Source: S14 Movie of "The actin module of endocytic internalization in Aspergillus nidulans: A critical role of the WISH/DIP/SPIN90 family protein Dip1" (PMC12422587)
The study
The authors use fluorescent F-actin reporters and live microscopy in the fungus Aspergillus nidulans, together with deletion or conditional alleles of endocytic genes, to study how actin works at endocytic sites (actin patches) and how endocytosis relates to hyphal growth.

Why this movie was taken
It is part of the tests on SlaB, the homologue of budding yeast Sla2, which in yeast helps couple the endocytic coat at the membrane to the actin machinery. The strain carries slaB under a promoter that is on with nitrate and off with ammonium; the spores were germinated on ammonium, so the germling is deficient in SlaB. It expresses Lifeact-GFP, which reports F-actin. There is one panel, a single germling in inverted grey, where darker means more signal. The movie was acquired at 4 fps; the printed clock (minutes:seconds.milliseconds) runs from 00:00.000 to 02:04.500. No scale bar is visible, and the focal plane or projection is not stated.

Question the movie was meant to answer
Where is F-actin in a germling lacking SlaB, and how does it behave over time?

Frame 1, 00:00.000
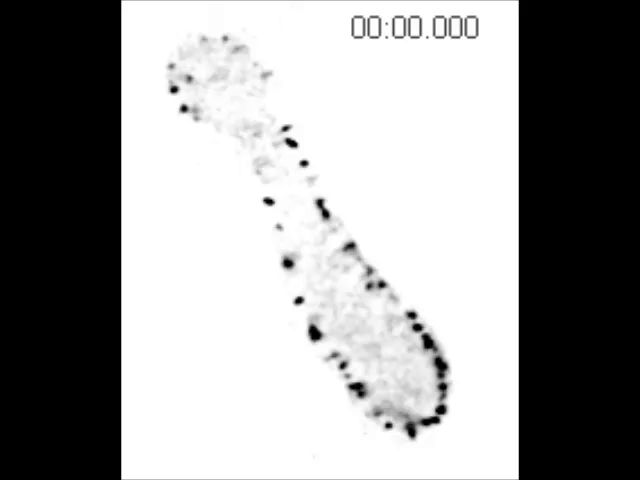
In this *Aspergillus nidulans* germling, a spore has produced a germ tube that normally grows by delivering secretory vesicles to its apex, while endocytosis just behind the tip retrieves membrane and proteins for recycling. At each endocytic site, a coat assembles on the membrane and a brief burst of branched F-actin, an actin patch, helps bend the membrane inward against turgor. In yeast, Sla2 links coat and membrane to that actin; without it, actin keeps polymerising as comet-like tails while the membrane fails to internalise. The experiment asks whether loss of SlaB similarly uncouples actin from endocytosis.

Lifeact-GFP shows that the SlaB-deficient cell still assembles F-actin, mostly as cortical foci. The rounder end is probably the spore and the broad, club-like end the growing pole, a shape consistent with poorly focused growth. Foci are sparse along the neck but crowd around the broad end, some fused into larger masses, and they extend around its extremity rather than forming a clear subapical collar. Weak signal fills the cytoplasm, and a diffuse band reaches inward from the cortex at the broad end; it could be an actin tail or out-of-focus patches. One frame cannot show whether these foci turn over or internalise.

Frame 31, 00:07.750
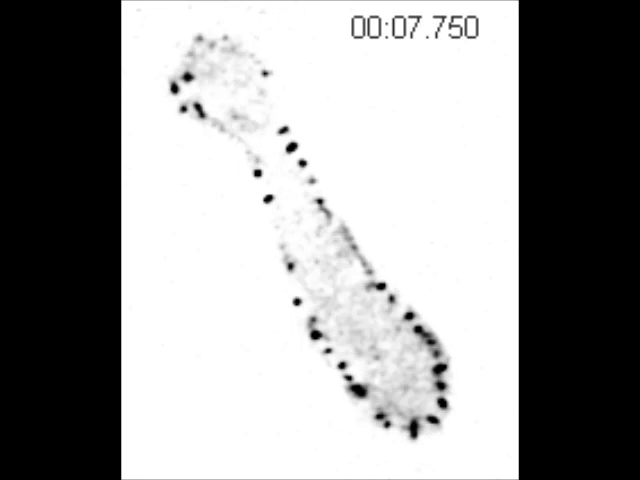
F-actin here appears to have two behaviours: anchored cortical foci, and more mobile actin running between them. Over these 8 s many foci around the broad end and along the neck hold their positions while changing shape or intensity, so actin is being remodelled at largely fixed sites. In wild-type hyphae filmed with the same reporter in this study, most patches last roughly 4-12 s, so 8 s of persistence does not yet show stalled endocytosis.

The mobile component is clearer. Midway along one flank, a compact focus gives way to a thin strand along the cortex, and on the broad end's flank neighbouring foci merge into a streak by 2.5–3.75 s, then separate again. Near the spore, foci strengthen and a faint strand extends into the neck, where a new focus appears. The diffuse band at the broad end largely fades, so it was transient. These strands could be comet-like tails expected if polymerisation is uncoupled from membrane, but cables or actin drifting through focus remain possible.

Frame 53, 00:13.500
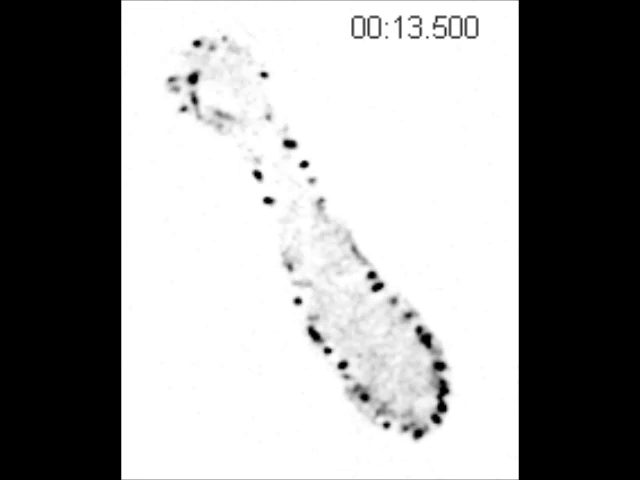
Actin at the cortical sites is not frozen: over these 6 s some foci lose F-actin while others keep or gain it, so SlaB-deficient cells can still disassemble actin. A large mass on one flank of the broad end breaks up and dims within about 4 s, leaving a smaller focus, and an outermost spore focus fades to a smear. Meanwhile two neck foci and an isolated one farther along the same flank barely move, and neighbouring foci on the opposite flank merge into a denser mass.

The flank strand offers the clearest sequence. A small focus appears at its end, fuses by 10.5 s with the neighbouring focus, which had stretched inward, and then separates as a distinct bright focus while the strand shortens and fades. Actin may be redistributing along the cortex, or a new site may have assembled there. Strands also become clearer inside the spore. No focus can be followed from cortex into cytoplasm, which fits poor internalisation but does not prove it.

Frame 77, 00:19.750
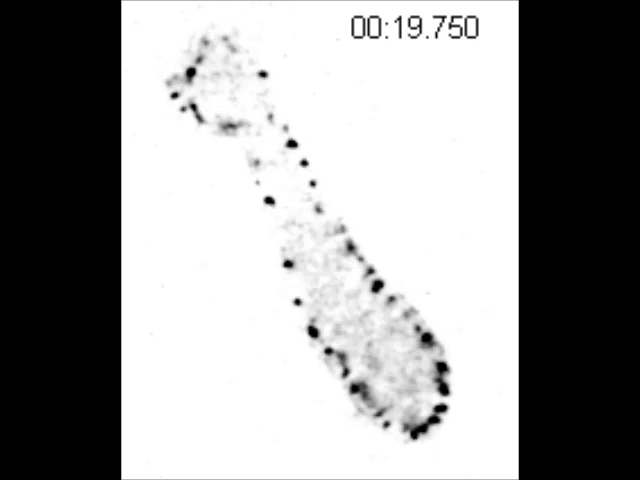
Cortical sites now show different fates side by side, so SlaB deficiency does not put all patch actin into a single stalled state. One neck focus that had held its place since about 2 s stays bright until 18 s, then loses most of its F-actin within about a second, while its neighbour stays bright and fixed. Farther along that flank, a faint smear condenses into a distinct focus by 17.5 s, so F-actin can still assemble at a cortical site within a few seconds.

The broad end gives two stronger candidates for uncoupled polymerisation. One steady focus shifts slightly inward after 17.5 s and spreads into an arc. Nearer the extremity, loose actin resolves into a cortical focus with a diffuse tail trailing inward and tipward, as expected if actin grows while its site stays at the membrane. The arc could instead be a brief internalisation or actin dispersing, since Lifeact does not mark membrane. At the extremity, neighbouring foci join into a nearly continuous row by 16.5 s and persist, probably crowded sites with merging actin.

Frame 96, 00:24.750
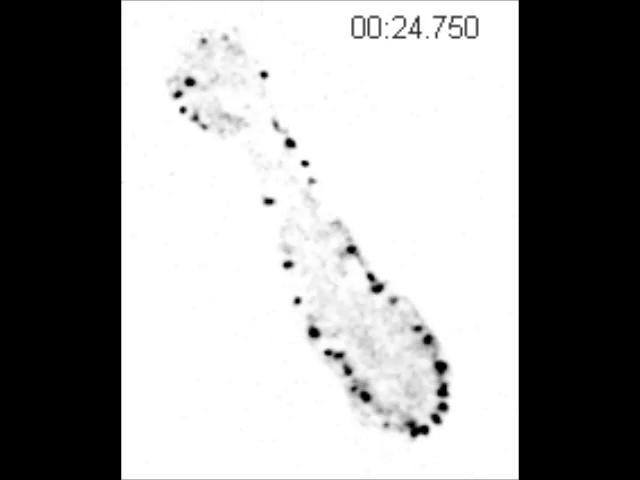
Many cortical sites have now held F-actin without a gap for 25 s, which is longer than the patches in this study's wild-type hyphae, none of which I could follow beyond 20 s. They include well-isolated foci on the neck and on the flank of the broad end, so this is not only neighbours overlapping. Prolonged actin at sites that do not finish is what loss of Sla2-type coupling would predict.

The two candidates for uncoupled tails both condense into compact foci. On the broad end's flank, the diffuse tail has a distinct focus at its inner, tipward end by 20.5 s. This focus brightens while the original weakens, and it dominates by 24.75 s. F-actin may have shifted from its site, or a neighbouring site may have assembled. The nearby arc breaks into a short chain of foci by 23.75–24.75 s, which weakens the idea that it was internalising.

At the extremity, the row partly separates into discrete foci, supporting crowded sites with merging actin. On the opposite flank, a smear sharpens into a bright focus, with a thin strand toward its neighbours. A faint streak deep in the broad end and a strand in the spore both fade, perhaps cables or actin leaving focus.

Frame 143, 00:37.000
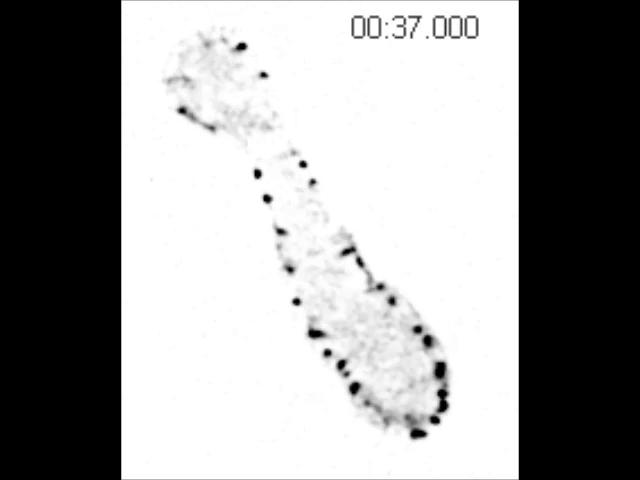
A fixed cortical site on the broad end's flank repeatedly changes the actin attached to it, which supports the uncoupled-tail idea. The tipward focus that dominated at 24.75 s loses F-actin, while the original site regains it. By 31.5–32.75 s that site carries a tapering tail that runs toward the extremity, almost to the haze beside the apical foci; it breaks up by 37 s as the focus stays bright and in place. Probably one site supports successive rounds of polymerisation, though closely spaced sites firing in turn, or a short cable between sites, could look similar.

On the opposite flank, a strand linking three foci persists through most of this interval, so not every linear structure here is fleeting. Assembly and loss continue elsewhere. A bright neck focus fades after 28.75 s, and two new foci appear across the neck by about 32.75 s and strengthen. In the spore, a long-held focus dwindles to a faint strand, a bright mass flares briefly at its outer pole near 35–36 s, and flank foci give way to a continuous cortical strand, perhaps a cable or merged tails. Most sites around the extremity keep their places and their actin throughout, well beyond the wild-type patch lifetime.

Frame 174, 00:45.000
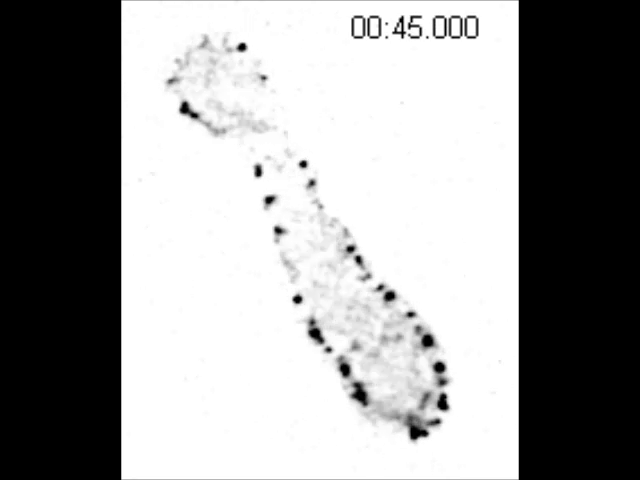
F-actin leaves the cortex here in a way I can follow. Near the extremity, cortical foci merge into a continuous row by 38.25 s, which bulges inward at 39.5 s. A focus then separates, lies clear of the row by 42.25 s, and fades to a streak by 45 s, while foci remain at the cortex. It could be an internalised patch, but in a SlaB-deficient cell a piece of actin breaking off its site is equally plausible, since Lifeact does not show whether membrane came with it.

The opposite flank gives better evidence for a tail on an anchored site. A mass pointing inward at 37 s swings until its extension lies along the cortex toward the spore, then shrinks, while its base holds its place. The flank strand again links fixed foci at 38.25 and 42.25 s, then fragments.

Along the neck, one focus disappears while two others dim and recover in place, consistent with repeated polymerisation at the same sites, or with focal drift. Where spore meets neck, a focus lights up at about 40 s and gives way to a faint strand that reaches into the neck by 41.75 s, probably a short moving cable.

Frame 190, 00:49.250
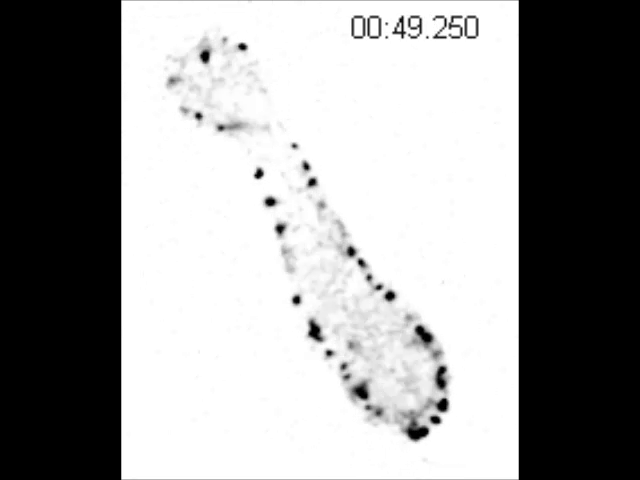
The actin that separated near the extremity does not persist: its streak becomes a faint spot, then a smear, and is gone by about 47 s, while cortical foci beside it stay bright. Rapid disassembly away from the cortex fits both a shed actin fragment and an internalised patch uncoating, so the route remains unresolved.

The large flank mass then provides another tail candidate. From 46.25 s it extends F-actin along the cortex toward the extremity while its base holds still; by 49.25 s the extension has broken into small foci. Its neighbour on the spore side shrinks into two weak foci. On the opposite flank, the strand again resolves into separate foci by 48.25 s, which strengthens the view that it consists of merging cortical actin rather than a stable cable.

In the spore, a smear condenses into an elongated, then rounder, bright focus by 47.75 s, so new assembly is not confined to the growing end. Three neck foci stay anchored throughout.

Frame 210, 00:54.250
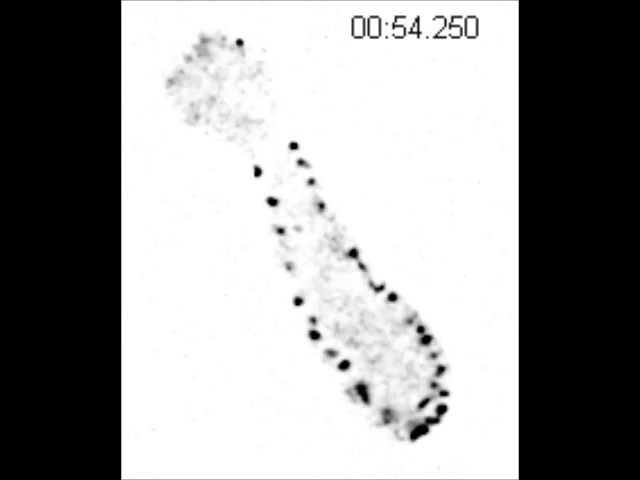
F-actin beside the extremity now forms a rod lying just inside the cortical row. A diffuse inner band at about 50 s sharpens into a streak by 51.75 s, touching a bright cortical focus, then stands apart by 52.5 s and persists while the outer foci hold their places. This resembles the earlier detachment, but the rod lasts longer. A detached tail, a short cable or an internalised patch could all look like this.

Flank foci merge into a strand by 51 s, which thins around a fixed focus nearer the neck and by 54.25 s reaches the next sites. Its repeated return favours renewed polymerisation along the same sites. On the opposite flank, two weak foci give way to one bright focus, while a larger mass shrinks to a compact focus.

The spore loses most cortical F-actin: its newly assembled focus is gone by 51.75 s and its basal strand by about 53.5 s. Focal drift may contribute, but one spore focus stays sharp, and neck foci strengthen or persist, suggesting local disassembly.

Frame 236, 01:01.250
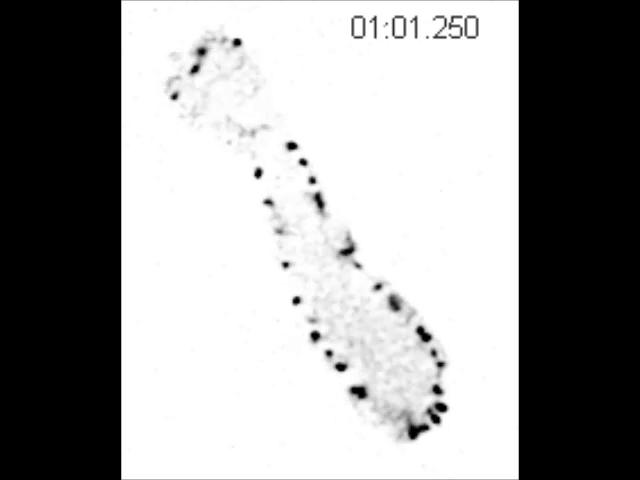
A fixed cortical site on the flank gives the best case yet for an anchored actin tail. The strand linking it to its neighbours breaks by 55.5 s, leaving a tail that tapers toward the growing end; this thins at 57.75 s, thickens at 60 s and has mostly shrunk by 61.25 s, while its base barely moves. Probably polymerisation is renewed at a site that has not internalised, as expected without SlaB, though Lifeact cannot show the membrane. The next site tipward briefly extends a similar strand, becomes two foci, then a diffuse mass.

The rod beside the extremity rejoins a cortical focus by 56.75 s, then shrinks over the next two seconds. That favours a cortex-associated tail over an internalised patch, though closely spaced structures could overlap.

The spore reassembles F-actin: a smear condenses at 57.75 s, dims, then resolves into two foci, with a third appearing nearby. Its earlier loss was therefore temporary, whether from disassembly or focal drift.

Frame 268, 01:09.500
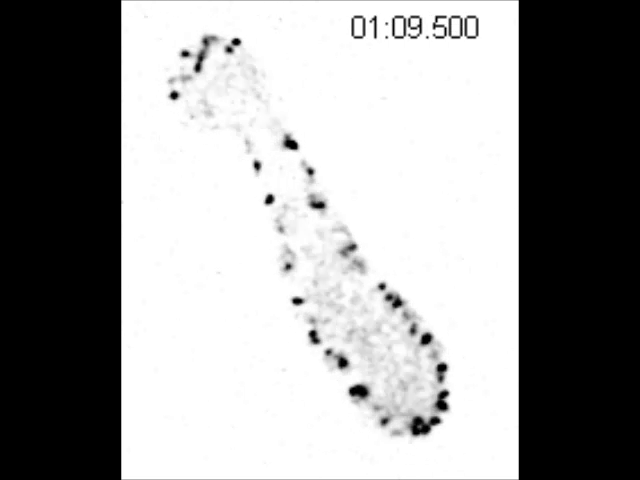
Cortical sites in the SlaB-deficient germling keep cycling between diffuse and compact F-actin without visibly leaving the cortex. The diffuse mass left on the flank at 01:01 spreads further by 62.5 s, then condenses into a cortical chain by 65.25 s, merges into a short rod and resolves into adjacent foci by 69.5 s. Probably actin reassembles on retained sites, though new neighbouring sites could look similar. The row at the extremity likewise fuses at 65–66.5 s and separates again, while the inner band beside it fades, so that merger is reversible.

On the opposite flank, the large mass briefly extends inward at 65.25 s and recompacts with its base in place, consistent with another short anchored tail. Turnover continues nearby: two neck foci lose most of their F-actin by 66.5 s, and one focus is distinct there at 69.5 s.

In the spore, two foci become joined by a strand from about 62 s that is still present at 69.5 s, and new foci appear beside it. A fainter strand runs from the spore to a fixed neck focus between about 62 and 69 s. Both could be short cables; the first could also be a tail.

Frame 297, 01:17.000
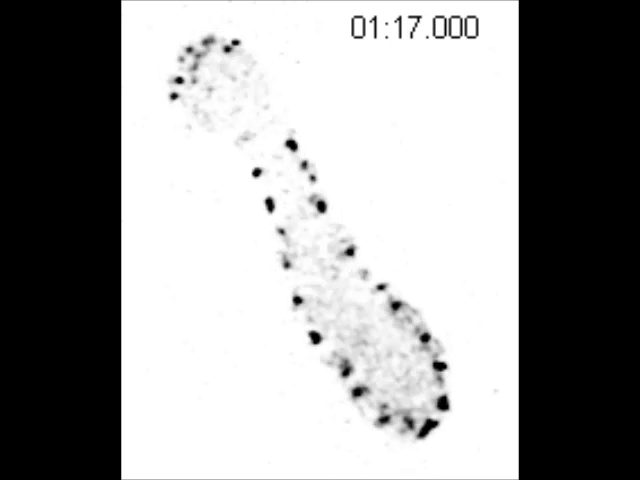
F-actin again grows out from a cortical site that stays put. On the flank of the broad end, a fixed focus sends a tapering tail along the cortex toward the neck by 72 s; the tail thickens at 73.5–75.75 s, then shrinks to a compact focus by 77 s. An earlier tail on this flank pointed tipward, so polymerisation there probably has no fixed direction, although a neighbouring patch assembling and merging could look similar. On the opposite flank, one focus loosens into a hook at 73.5 s and recondenses by 77 s, while the adjacent large mass shrinks in place.

At the extremity, part of the fused cluster becomes diffuse actin just inside the cortex, and by 77 s the remaining sites merge into a short cortical rod. Actin is thus lost and rearranged without a traceable inward-moving focus.

The spore strand, present since about 62 s, fades by 74.5 s, partly returns, then breaks into small foci. Neighbouring foci stay sharp, favouring local disassembly over whole-cell defocus.

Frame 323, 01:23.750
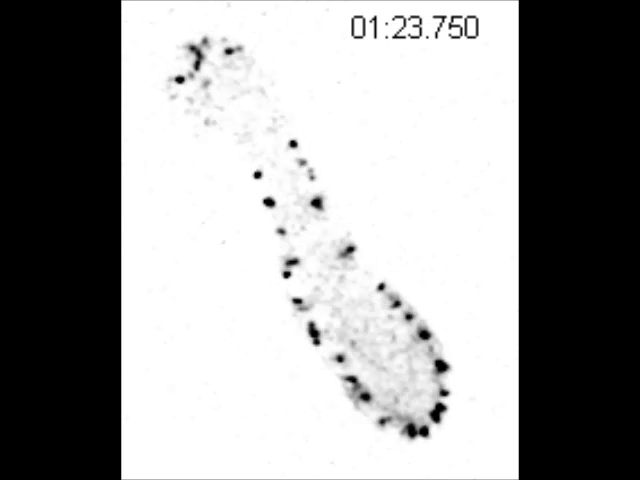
Crowded cortical sites keep breaking up and reforming their F-actin, and the cortical rod at the extremity again proves to be a composite. It lengthens until 79.5 s, then resolves into separate foci by 83.75 s, all still at the cortex. On one flank, a focus swells into a large mass by 80.5 s, splits in two at 82.75 s and its halves then spread apart along the cortex. This could be one actin network fragmenting or two neighbouring sites losing a shared cloud.

New assembly is clear on the opposite flank: diffuse actin between two fixed sites condenses into a focus by 80.5 s, is briefly linked to the next site, then stands alone. So not every strand there need be a tail. At the base of the neck, one site fades to haze by 80.5 s and reforms by 81.5 s, then points inward as a short streak, probably renewed polymerisation at a retained site.

In the spore, one cortical focus disappears while its neighbour stays sharp, and nearby foci merge into a curved strand.

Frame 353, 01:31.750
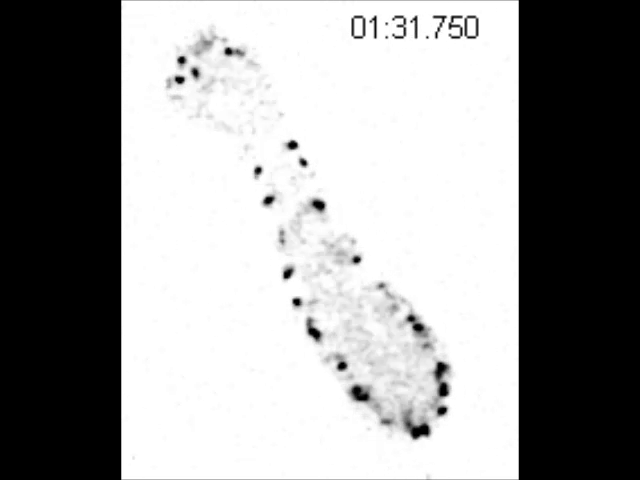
F-actin at the extremity now thins out locally, after a transient link between crowded cortical sites. Two neighbouring foci elongate into a rod along the cortex by 89 s, almost reaching the apical mass. The rod breaks up, and by 91.75 s only one focus remains there, with a cleared gap beside the mass. The mass keeps its place while hazy actin points inward from it, a possible short tail. No focus travels inward from the gap, so local disassembly is the simpler reading.

Where the neck widens into the broad end, a site that had stayed put now moves: after about 90.5 s its compact focus shifts tipward along the cortex and leaves haze behind. This could be actin carried off its site with a trailing tail, or a new patch assembling as the old one disperses. Farther along this flank, two sites lose most F-actin, while one extends a thin tail at 90.25 s that shrinks by 91.75 s. On the opposite flank, a focus nearly vanishes by 01:26.5 and reforms close by from 01:27.75, probably renewed assembly at or beside a retained site.

In the spore, the curved strand loosens, straightens at 89 s and fades to haze as separate foci sharpen, consistent with transient actin rather than a stable cable.

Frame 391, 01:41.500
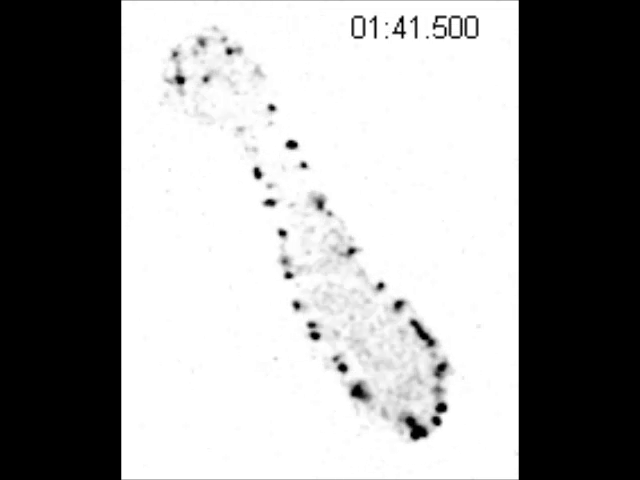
Crowded cortical F-actin fuses again on one flank of the broad end. There, two foci become a chain of about four by 96.5 s, then merge into a continuous cortical rod by 101.5 s; beside it, haze condenses into a separate focus. Total signal on this stretch rises only by about 5%, so the cell is mostly rearranging actin already there rather than building up a larger store. Because separate foci come first, the rod is probably crowded sites with merging actin rather than one long tail.

At the extremity, the cleared gap partly refills. The focus bordering it elongates by 96.5 s, and a small second focus separates by 98.25 s and strengthens, either a new site or actin split from its neighbour. The haze beside the apical mass condenses into a focus that stays attached through 101.5 s, so it could be a compacted tail or a neighbouring site; it does not move inward.

Along the neck and its base, one focus disperses and only partly recovers, while the one that had begun to move tipward vanishes by 95 s and a focus reforms nearby by 101.5 s. A new focus also appears where spore meets neck, so assembly remains distributed along the whole germling.

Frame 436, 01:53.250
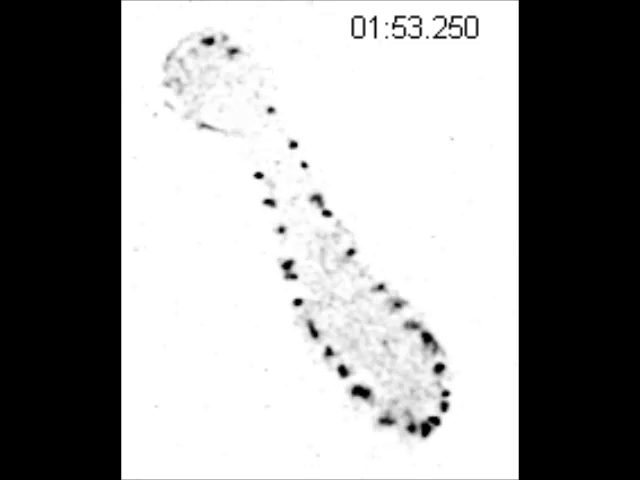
A short actin rod detaches from a fixed cortical site and travels. From about 01:46 a thin strand extends from a neck focus toward the spore; it condenses into a rod that is free of the focus by 01:47.5, moves about half a neck width in 3 s and disappears at the spore by 01:51, while the focus stays behind. By 01:53 another strand lies on the same side of the spore. These look like the moving F-actin 'worms' this study films in other hyphae; a cable sliding or treadmilling would explain them.

Near the growing pole, new cortical sites appear and stay put. Between the large flank mass and the extremity, haze condenses into a focus by 01:49.25 and strengthens, and a second focus farther back becomes distinct by 01:49. The apical mass loosens into a row of discrete foci by 01:51.5, with none travelling inward.

On the opposite flank, the continuous rod resolves into separate foci by 01:45.5, supporting crowded sites with merging actin. One then swells and extends a tapering tail tipward by 01:51.5–01:53.25 while its base barely shifts, probably renewed polymerisation. The large mass splits by 01:45.5 and rejoins by 01:49.25.

In the spore, a long-lasting focus fades after 01:49.25.

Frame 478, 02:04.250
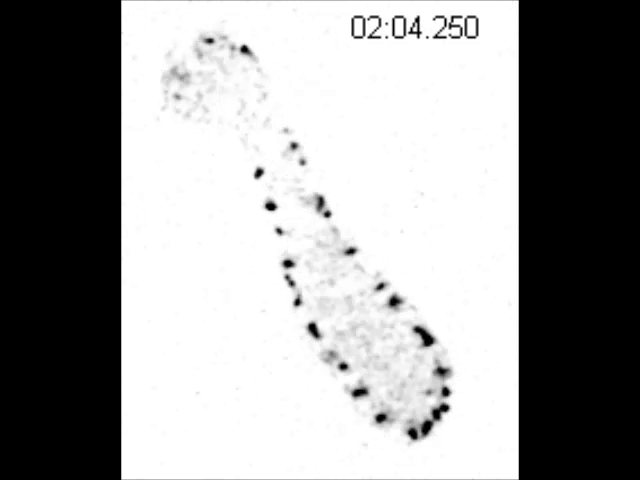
F-actin is mobile at the cortex even though most sites stay put. The thin spore strand travels into the neck by 01:57, opposite in direction to the rod that had just reached the spore along the same side. Its leading end meets the neck focus that rod had left; it then shortens and is gone by about 02:00.5. A short cable gliding or treadmilling along the cortex would explain this. A travelling comet tail is less likely, because no bright head leads it.

On one flank, actin beside a fixed focus at the base of the broad end moves tipward, separates by 02:02.5 and nearly reaches the next site by 02:04. Farther along, a short cortical rod splits into two foci and closes up again, while another focus fades to haze. On the other flank, two foci merge into a rod that persists.

At the extremity, faint actin appears just inside one site at 02:02.25–02:02.5 and leaves a weak detached spot, either shed actin or an internalised patch. Many other cortical sites hold their F-actin throughout, including an isolated flank focus that has never gone dark since the start. This fits actin uncoupled from internalisation, though only a membrane or cargo marker could prove it.

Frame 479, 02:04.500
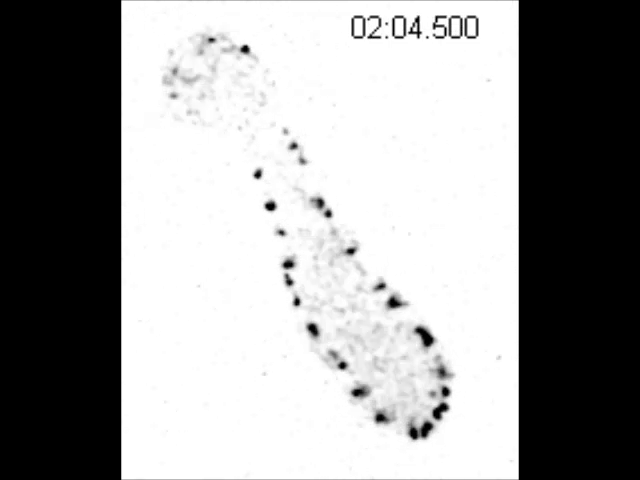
The F-actin pattern does not visibly change over this last quarter second, because patch assembly and loss here take seconds. The cortical foci along the neck, both flanks and the extremity hold their places, and small differences in their outlines are no larger than frame-to-frame flicker. The weak spot just inside the cortex near the extremity is still present and has not moved deeper, so it remains either shed actin or an internalised patch.

The movie therefore ends with the SlaB-deficient germling still carrying crowded cortical F-actin right around a pole that has not measurably advanced. The long persistence of many foci is the stronger sign of endocytic sites that keep actin without completing internalisation. The lack of an actin-poor apex is weaker evidence: in Neurospora crassa, slow-growing germlings normally carry an apical cap of patches that becomes a subapical collar only later [PMC12387980].

